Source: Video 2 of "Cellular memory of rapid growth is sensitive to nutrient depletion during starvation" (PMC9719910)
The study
The authors move Escherichia coli between fresh LB and spent medium (filtered supernatant of a 17 h stationary-phase culture), in microfluidic flow cells or in test tubes, and measure single-cell growth from time-lapse images.

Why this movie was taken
It belongs to the test-tube experiment. Stationary-phase cells were diluted into fresh LB for 1 h, separated from their supernatant, resuspended in spent medium in a test tube for 3 h with air, then placed on a 1% agarose pad made with fresh LB and imaged at 37°C. The movie is a small crop around one cell, in what looks like phase contrast (the cell is dark on a grey background), taken with a 100X objective; no fluorescent marker is shown. The text gives 55 min of tracking; with 56 frames this suggests about 1 min per frame, but the interval is not stated. There is no printed clock or scale bar. The supplied caption is empty; the movie was identified from its number and the text.

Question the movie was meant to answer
How does the size and appearance of a single cell change over time on fresh medium after this treatment?

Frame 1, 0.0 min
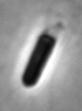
This is a single rod of *Escherichia coli*, a crowded cytoplasm enclosed by the inner membrane, a thin periplasm with its peptidoglycan wall, and the outer membrane. In rich medium, nutrient uptake fuels ribosome and protein synthesis, turgor presses the inner membrane against the wall, and wall insertion along the cylinder lengthens the rod at nearly constant width until it divides. This cell had an hour in fresh LB to leave stationary phase, then three hours in spent medium, and is now back on fresh LB agarose. The movie asks whether and how it recovers.

At the start the cytoplasm is dense and apparently intact, since it is dark in phase contrast, where darkness reflects dry mass. Its two ends differ: one is a smooth hemispherical pole, the other blunt, with a faint grey tag at one corner, a small grey spot beyond, and a paler patch in the cytoplasm just behind it. Probably the cytoplasm has pulled back from this pole, leaving an enlarged periplasm inside the old envelope; plasmolysis is reported in starved *E. coli* (PMC9728487). Shed membrane or remains of a neighbour could look similar. The paler patch could be a dished inner membrane, or a polar protein aggregate, which appears phase-bright in stationary-phase cells that are slow to regrow (PMC8858994). A single frame cannot tell whether the cell is growing.

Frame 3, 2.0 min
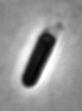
The cytoplasm appears to advance at the blunt pole, toward the pale space there. Over these two minutes its flat edge moves outward by about 3% of the dark body's length and bulges into a lopsided dome, furthest forward beside the grey tag. The rounded pole shifts outward by about 1% and the width barely changes, while the tag and distal spot stay almost where they were.

If the spot marks the old envelope's tip, this could be the inner membrane moving back toward a wall that is already there: resumed uptake and metabolism would raise cytoplasmic solutes, water would follow, and the protoplast would swell into the enlarged periplasm. But the cell's interior darkens at the same time, whereas water entry alone should dilute it and make it paler. New mass or a change of focus on a slightly tilted rod would fit that better.

The 4% total gain is below the roughly 7% that a fast-growing *E. coli* in LB would add in two minutes. One-sided movement argues against ordinary elongation, but neither elongation nor refilling is established.

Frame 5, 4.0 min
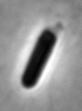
The cytoplasm again seems to extend into the blunt end, now across most of the cell's width. Its front moves outward at both one-minute steps and the dark body lengthens by about 6%, close to the 7% expected of full-speed growth in LB. The gain is mostly at this end: the front accounts for about 4.5%, the opposite pole for about 1.5%, and the distal spot stays put as the gap to it narrows. *E. coli* inserts new wall along its cylinder, so growth alone would not explain why one end moves more unless the other were held by the agarose.

Dense cytoplasm now appears to occupy the place of the grey tag, which could mean the tag was a thin tongue of cytoplasm or membrane still attached to the envelope. The paler patch behind the front fades too.

Refilling of the polar space by a swelling protoplast remains possible. However, the flanks soften and the interior darkens over the same two minutes. Swelling should dilute the interior, so focus shifting on a slightly tilted rod could produce much of this advance, and I would not yet call it either growth or refilling.

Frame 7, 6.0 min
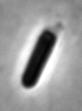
The cytoplasm shows no net advance. The dark body gains about 2% by 5 min and loses it again by 6 min, so over the two minutes its length, its rounded pole and its width are unchanged. *E. coli* growing at full speed in LB would lengthen by about 7% in this time, so this cell is not elongating like that. A gain that comes and goes within a minute is also not wall growth, which does not reverse.

The front changes shape instead: its dome flattens into an oblique edge, and the paler patch behind it becomes clearer again. The inner membrane there may still be dished inward, or the patch may be a lasting body near the pole, such as a protein aggregate, hidden and revealed as focus shifts. The flanks sharpen as the patch returns, which favours focus; the brighter halo adds little, because the whole field brightens at this frame. Probably metabolism and wall synthesis are still restarting, but the frames cannot show that.

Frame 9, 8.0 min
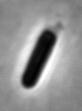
The cell is still holding its length. The dark body changes by only about 1.5% over these two minutes, within the frame-to-frame flicker of about 2%, and the rounded pole and width stay put. There has been almost no net gain for about four minutes, in which a cell at full speed in LB would lengthen by nearly 15%. Uptake and protein synthesis may already be restarting, but they are not yet producing visible elongation.

At the blunt pole the cytoplasm's front rounds from an oblique edge back to a dome, and the paler patch behind it fades somewhat by the end of the interval. This could be the inner membrane easing outward under turgor as the last indentation fills. However, the patch has now faded, returned and faded again, and the interior darkens slightly each time it goes. That pairing suggests a focus effect, so neither change is firm evidence of movement.

Pale space still separates the cytoplasm from the spot, so if that spot marks the envelope's tip, refilling is incomplete.

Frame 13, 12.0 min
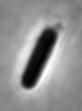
The cytoplasm appears to advance again at the once-blunt pole, ending a stall of about six minutes. Its front edges outward slowly until 11 min, then moves about 2% of body length toward the distal spot in the last minute. Over the four minutes the dark body lengthens by nearly 4%, about 3% of it at this end, while the rounded pole shifts by less than 1% and the width and spot stay in place. A cell at full speed in LB would gain nearly 15%.

The advance is again one-sided, so if real it fits refilling of the pale polar space better than elongation along the cylinder: restarting metabolism would be adding solutes and some new mass, pushing the inner membrane outward. But the last-minute step coincides with softening flanks, a darker interior and a fading patch behind the front, so focus may be responsible for much of it. A weak grey link still joins front and spot, consistent with residual envelope, though attached debris could look the same.

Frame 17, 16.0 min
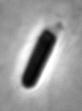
The cell has probably still not begun to elongate, and its cytoplasm again ends short of the distal spot. The front holds until 14 min, then appears to draw back over the next two minutes, by roughly 5% of the dark body's length. The domed end becomes oblique, with the paler patch behind it. The rounded pole draws in by about 1%, and the spot stays in place.

A real retreat would mean the protoplast lost water or turgor, or the inner membrane peeled from the envelope again. But water loss should make the cytoplasm denser and darker, and instead its interior becomes paler while the flanks sharpen strongly. Focus could therefore explain much of the retreat, and equally the apparent advances at 2 to 4 min and at 12 min, when the flanks softened and the interior darkened.

Either way, 16 minutes on fresh LB, almost a doubling time for fast-growing *E. coli*, have produced no secure gain in length, so this looks like a lag. The dense cytoplasm argues against gross lysis but does not prove viability.

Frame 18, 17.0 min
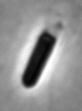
The cell still shows no elongation, and its cytoplasm now ends farther from the distal spot. Over this minute the front draws back by another 3 to 4% of the dark body's length and flattens into an oblique edge, with a faint grey tag at its leading corner as at the start. The rounded pole draws in by under 1%, and the width and spot stay in place.

The flanks, front and spot all become sharper, and the interior paler, so focus probably explains much of this. If real, the retreat would mean the inner membrane pulling farther from the polar wall through water loss, but that should have made the cytoplasm darker. The dark body is now within 1% of its length at 2 min, when the outline was about as sharp. That comparison shows no net gain in fifteen minutes, during which full-speed growth in LB would have added nearly 70%.

The pale polar space and the paler patch behind the front are both back. The patch may be a dished membrane, locally thinner cytoplasm or a polar aggregate. The rest of the cytoplasm remains dense, so there is no sign of lysis.

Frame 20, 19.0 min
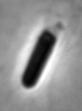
The cell is still in its lag. The dark body regains about 3% in the first of these two minutes, almost all at the blunt pole, then gains nothing in the second. Full-speed growth in LB would have added about 7%, and this partial rebound only recovers some of what was lost by 17 min. The far pole, width and distal spot essentially hold their places.

The retreat seen at 16 and 17 min does not continue, which argues against progressive water loss or collapse of the protoplast. The cytoplasm's front stays oblique, with its leading corner still ahead and the paler patch still clear behind it, while the flanks soften and the interior darkens. Focus is therefore again a likelier cause than an inner membrane moving out.

The cytoplasm stays dense and pale space still separates it from the spot. Probably the cell is rebuilding ribosomes and metabolic capacity before it lengthens, but a dormant or non-growing cell would look the same so far.

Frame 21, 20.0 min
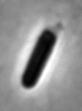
The cell has still not clearly left its lag. Its cytoplasm bulges back into a dome at the once-blunt pole and comes about 2 to 3% of body length closer to the distal spot, but the rounded pole, width and spot stay where they were. This is about what full-speed growth in LB would add in a minute, yet it is also no larger than the earlier swings, which reversed.

The paler patch behind the front fades and the spot blurs along with the advance, as in earlier focus-linked changes, so I would not count it as refilling yet. If real, turgor would be pushing the inner membrane outward into the pale polar space.

The grey link between front and spot is easier to see, which weakly supports residual envelope or membrane joining them, although blur could also bridge the gap. A lasting gain over the next few minutes would be the first good evidence of recovery.

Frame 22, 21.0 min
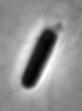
The cell holds the small gain its cytoplasm made a minute ago and perhaps adds to it. The front at the once-blunt pole moves a further 1 to 2% of body length toward the distal spot, mostly at the shoulder that had lagged, so this end now looks almost as round as the opposite pole. That far pole and the width do not change measurably, so there is still no sign of the whole cylinder elongating.

If real, turgor is pressing the inner membrane more evenly into the polar cap, which would fit a protoplast regaining solutes and water as metabolism restarts. But the front also reached a full dome at 12 min and then appeared to retreat, and the softer outline here again leaves focus as a possible cause. The step is within the usual flicker, and a narrow pale gap still separates the cytoplasm from the spot, so I would call this a possible, unconfirmed exit from lag.

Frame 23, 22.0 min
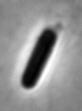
The cell is nearly holding its length: over this minute the dark body gains about 1%, within the usual flicker, the width is unchanged, and the cytoplasm still ends just short of the distal spot. A cell at full speed in LB would add 3 to 4% per minute, which should be just visible here, so elongation is still absent or much slower than that.

The cytoplasm keeps the dome it formed by 21 min at the once-blunt pole, even though the flanks partly sharpen again over this minute. It has neither retreated nor become oblique, and the paler patch has not returned, which slightly favours the inner membrane being pressed out into the polar cap by turgor. However, the end itself and the spot are still softer than at 17 to 19 min, when the oblique edge showed, so a focus offset at this pole could be preserving the rounded look. The test will be whether the dome survives when that pole is sharp again. The cytoplasm remains uniformly dense, with no sign of lysis.

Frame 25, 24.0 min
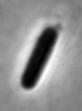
The cell's cytoplasm now appears to fill most of the remaining space at the once-blunt pole. Its domed front advances in both one-minute steps, lengthening the dark body by about 4%, and nearly meets the distal spot, which stays in place. The pale gap described in every earlier note is almost closed. The gain at 20 to 21 min was kept and added to, but the flanks soften and the interior darkens as the front advances. The body is only about 2% longer than at 14 min, when the outline was equally soft and the advance then reversed, so this is weak evidence of recovery.

The far pole shifts outward by less than 1% and the width holds, so the change, if real, fits an inner membrane pushed into existing envelope better than a whole cylinder elongating. Returning metabolism could be raising cytoplasmic solutes and mass so that turgor reseats the membrane against the polar wall. Slow elongation could also contribute, but full-speed growth would have added about 7%. If the spot marks the envelope's tip, further lengthening should soon carry it outward; loose debris could instead be overtaken or pushed aside.

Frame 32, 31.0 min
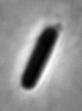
The cell stays in its lag: over seven minutes its cytoplasm gains no measurable length, whereas full-speed growth in LB would have added about 27%. The front dips back by about 2% at 25 min and then returns, which is within the usual flicker. Both poles, the width and the distal spot end where they began.

The advance seen by 24 min has not continued, and the spot has not been carried outward as a lengthening envelope would do. What does last is the full dome at the once-blunt pole, with no return of the paler patch. That fits an inner membrane now seated in the polar cap and held by steady turgor, but the outline is still soft, so a lasting focus offset could look the same.

If the refilling is real, restored volume alone has not restarted growth. Ribosome and wall synthesis may still be limiting, or the cell may be dormant or no longer viable; its dense cytoplasm shows only that it has not lysed.

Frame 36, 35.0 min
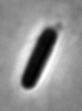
The cell still shows no elongation. Over four minutes in which full-speed growth in LB would add nearly 15%, its far pole, width and distal spot stay in place, and its cytoplasm gains no length. The front at the once-blunt pole holds until 33 min, then settles back by about 2% of body length, so a slightly wider grey gap separates it from the spot. That is within the earlier flicker, so I would not read it as shrinkage or water loss.

The dome stays rounded and the paler patch does not return, unlike at 16 to 17 min. This mildly favours an inner membrane still held out by turgor, though a small focus difference remains possible.

Well over one fast-growth doubling time has now passed without secure elongation. The cell may be in a long lag after spent medium, with biosynthesis still limiting, or it may be dormant or dead; its persistent density speaks only against lysis.

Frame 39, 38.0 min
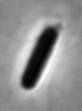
The cell still shows no secure elongation: its dark body gains about 3.5% over three minutes in which full-speed growth in LB would add about 11%. It holds until 37 min, then the cytoplasm at the once-blunt pole edges toward the distal spot, recovering what it lost by 35 min and adding about 1% to its length at 31 min. The far pole shifts outward by about 1%, and the width holds. The interior darkens with that last step, as in earlier reversible gains, so a focus change could account for most of it even though the flanks do not soften further.

The spot stays in place but now merges with the pole's shoulder in a grey wedge. This fits residual envelope or membrane still tethered there, though blur could bridge the gap to a loose particle too. The dome persists without the paler patch, so steady turgor remains plausible. Probably the cell is still limited by biosynthesis after spent medium, but a dormant or dead cell would look the same.

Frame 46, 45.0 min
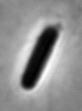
The cell is still not growing. In seven minutes its dark body changes by less than 1% in net length, where full-speed growth in LB would add about 27%. The far pole, width and distal spot hold their places, and no constriction appears at midcell. More than two fast-growth doubling times have now passed on fresh medium, so this is either a long lag or a cell that will not resume growth. Lags of 1 h to over 15 h are reported for single stationary-phase *E. coli* cells (PMC8858994), so the arrest is not yet exceptional.

The once-blunt pole stays a full dome without the paler patch. At 42 and 44 min the spot looks more distinct, but only because the front sits about 2% farther from it; the flanks are no sharper then. The dome therefore still cannot separate cytoplasm truly seated in the polar cap from a lasting focus offset.

Stationary-phase *E. coli* can store ribosomes as inactive dimers (PMC8778775) and hold low ATP. A similar state may persist here after spent medium, but the frames cannot separate that dormancy from death with an intact envelope.

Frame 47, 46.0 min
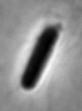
The cell remains arrested, with no measurable change in length or width over this minute; full-speed growth in LB would have added 3 to 4%. Both poles and the distal spot hold their places, and the once-blunt pole keeps its rounded dome without the paler patch.

The cytoplasm stays dense along the whole rod, so there is no sign of contents leaking out. Its flanks soften slightly and the halo dims, which is more likely a small focus drift than a loss of dry mass. The wedge joining the spot to the pole's shoulder persists, but says nothing new about whether it is envelope or attached debris.

One quiet minute adds little by itself, but it extends the arrest on fresh medium. The cell is keeping its shape and contents without visibly turning nutrients into new length, and dormancy and death with an intact envelope both remain possible.

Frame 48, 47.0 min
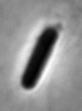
The cell is still arrested. Over this minute its dark body gains no length and instead looks about 1% shorter, mostly because the cytoplasm ends slightly farther from the distal spot at the once-blunt pole. The far pole hardly moves and the edges sharpen, so this is probably focus rather than water loss, and it is within the earlier flicker.

The once-blunt pole stays a full dome and the paler patch does not return. This says little about whether the inner membrane is seated in the polar cap, because the sharpening only undoes most of the last minute's blur and the outline is still much softer than at 16 to 17 min, when the oblique end showed. The spot now looks rounder and more separate from the pole's shoulder, so some of the grey wedge I described was probably blur, which weakens it as evidence for tethered envelope.

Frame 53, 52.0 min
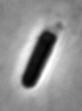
The cell is still arrested, and its cytoplasm again ends well short of the distal spot. Little changes until 51 min. Then, within one minute, the dark body shortens by about 8%: the front draws back by roughly 6 to 7% of its length and the far pole by about 1%, the dome becomes an oblique edge and the paler patch reappears behind it. The width and spot hold.

Water loss could retract a protoplast this fast, but it should make the cytoplasm darker, and instead the interior becomes paler as the flanks and spot sharpen. Nothing here suggests an osmotic shift either. More likely, refocusing has revealed a retraction that was there throughout, so the lasting dome was not evidence of cytoplasm seated in the polar cap. The length is now the same, within about 2%, as at 3 to 7 min and 16 to 20 min, when the cell looked similar. That is the clearest sign that the body has not lengthened in between.

The grey space between front and spot fits an enlarged periplasm inside residual envelope. After 52 minutes on fresh LB, neither elongation nor refilling is secure. The still-dense cytoplasm speaks against gross lysis, while dormancy and death remain indistinguishable.

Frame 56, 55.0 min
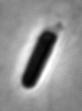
The cell ends the movie still arrested, its cytoplasm short of the distal spot. Over these three minutes the dark body changes by only 1 to 2%, within the flicker, and the poles, width and spot hold their places, whereas full-speed growth in LB would have added about 11%. The front's oblique edge rounds only slightly at the last minute, and there is no midcell constriction.

The retracted shape has persisted since 52 min with grey material still bridging front and spot. This favours an enlarged polar periplasm that was never refilled, though the bridge could still be attached debris. The paler patch behind the front is also back; a dished membrane, thinner cytoplasm or a polar aggregate could cause it. In other work, such phase-bright polar foci persisted in non-growing *E. coli* and dissolved when growth restarted (PMC8858994), but whether this patch is one is a guess.

Over 55 minutes, time for more than two fast-growth doublings, the cell has gained no secure length. Biosynthesis or turgor may not have recovered after spent medium. Because single-cell lags can last an hour or much longer, the movie cannot separate a long lag or dormancy from death without lysis.

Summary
*E. coli* lengthens when nutrient uptake fuels biosynthesis, turgor presses the inner membrane against the wall, and new wall is inserted along the cylinder. This cell, back on fresh LB after spent medium, did not visibly do this. At 0 min its dense cytoplasm ended bluntly at one pole, with pale space and grey material beyond, probably an enlarged periplasm inside old envelope. The cytoplasm's front appeared to advance until 5 min and by 12 to 14 min, retreat at 16 to 17 min, advance again from 18 to 24 min and hold a dome, then draw back within one minute at 51 to 52 min. The interior darkened whenever the body looked longer and paled whenever it looked shorter, the opposite of what swelling and water loss should do, and the flanks mostly softened and sharpened in step. I therefore do not read these swings as refilling. The final dark body is about 10% longer than the first, only slightly more than the 8% change in that single late minute. Width stayed nearly constant, no constriction formed, and the cytoplasm remained dense.

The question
The cell stayed nearly the same size for 55 min and kept its dense, rod-shaped body; only one pole changed appearance. Full-speed LB growth would give more than two doublings, which is excluded. Slight lengthening is harder to judge. The dark body looks about 16% longer than at 0 min by 12 min and about 21% longer at 38 to 45 min, but half of that is gone by 55 min. When frames of similar interior darkness are compared, the length at 52 to 55 min is within 1% of that at 3 to 7 min. Any real gain after the first minutes is therefore probably a few percent at most. The first two minutes have no good later match at the same darkness at 0 to 1 min, so a small early swelling cannot be ruled out. Appearance is only partly answered, because polar retraction is plain at 0, 17 and 52 to 55 min but focus obscures it between. One cell cannot establish the treatment's effect.

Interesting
1. The cytoplasm ends short of grey polar material at 0, 17 and 52 to 55 min. This could be plasmolysis, which is reported in starved *E. coli* (PMC9728487), with an enlarged polar periplasm. I am moderately confident; attached debris or a shed membrane vesicle remains possible. A cytoplasmic fluorescent protein combined with a periplasmic one and a membrane dye would distinguish them.

2. The apparent length changes are strongly one-sided, reversible and tied to interior darkness. Water moving in and out of the protoplast is possible, but I favour focus drift on a tilted cell; simple blurring alone would not lengthen it, so this too needs testing. Z-stacks at each time point would do so, with an osmotic shift as a positive control for retraction.

3. A paler patch lies just behind the blunt front whenever that end is sharp. It could be a dished inner membrane, thinner cytoplasm or a polar protein aggregate; phase-bright polar foci mark stationary-phase cells that regrow late or not at all (PMC8858994). Confidence is low. A tagged aggregate-binding chaperone such as IbpA would test it.

4. The cell keeps dense contents without growing. It could be in a long lag, in deep dormancy, or dead with an intact envelope. I am fairly sure of the arrest, but not its cause; lags of 1 h to over 15 h are reported (PMC8858994), so 55 min is too short to call it permanent. Propidium iodide, a membrane-potential dye, an ATP reporter and longer imaging could separate these, and many cells would show whether retraction predicts lag.

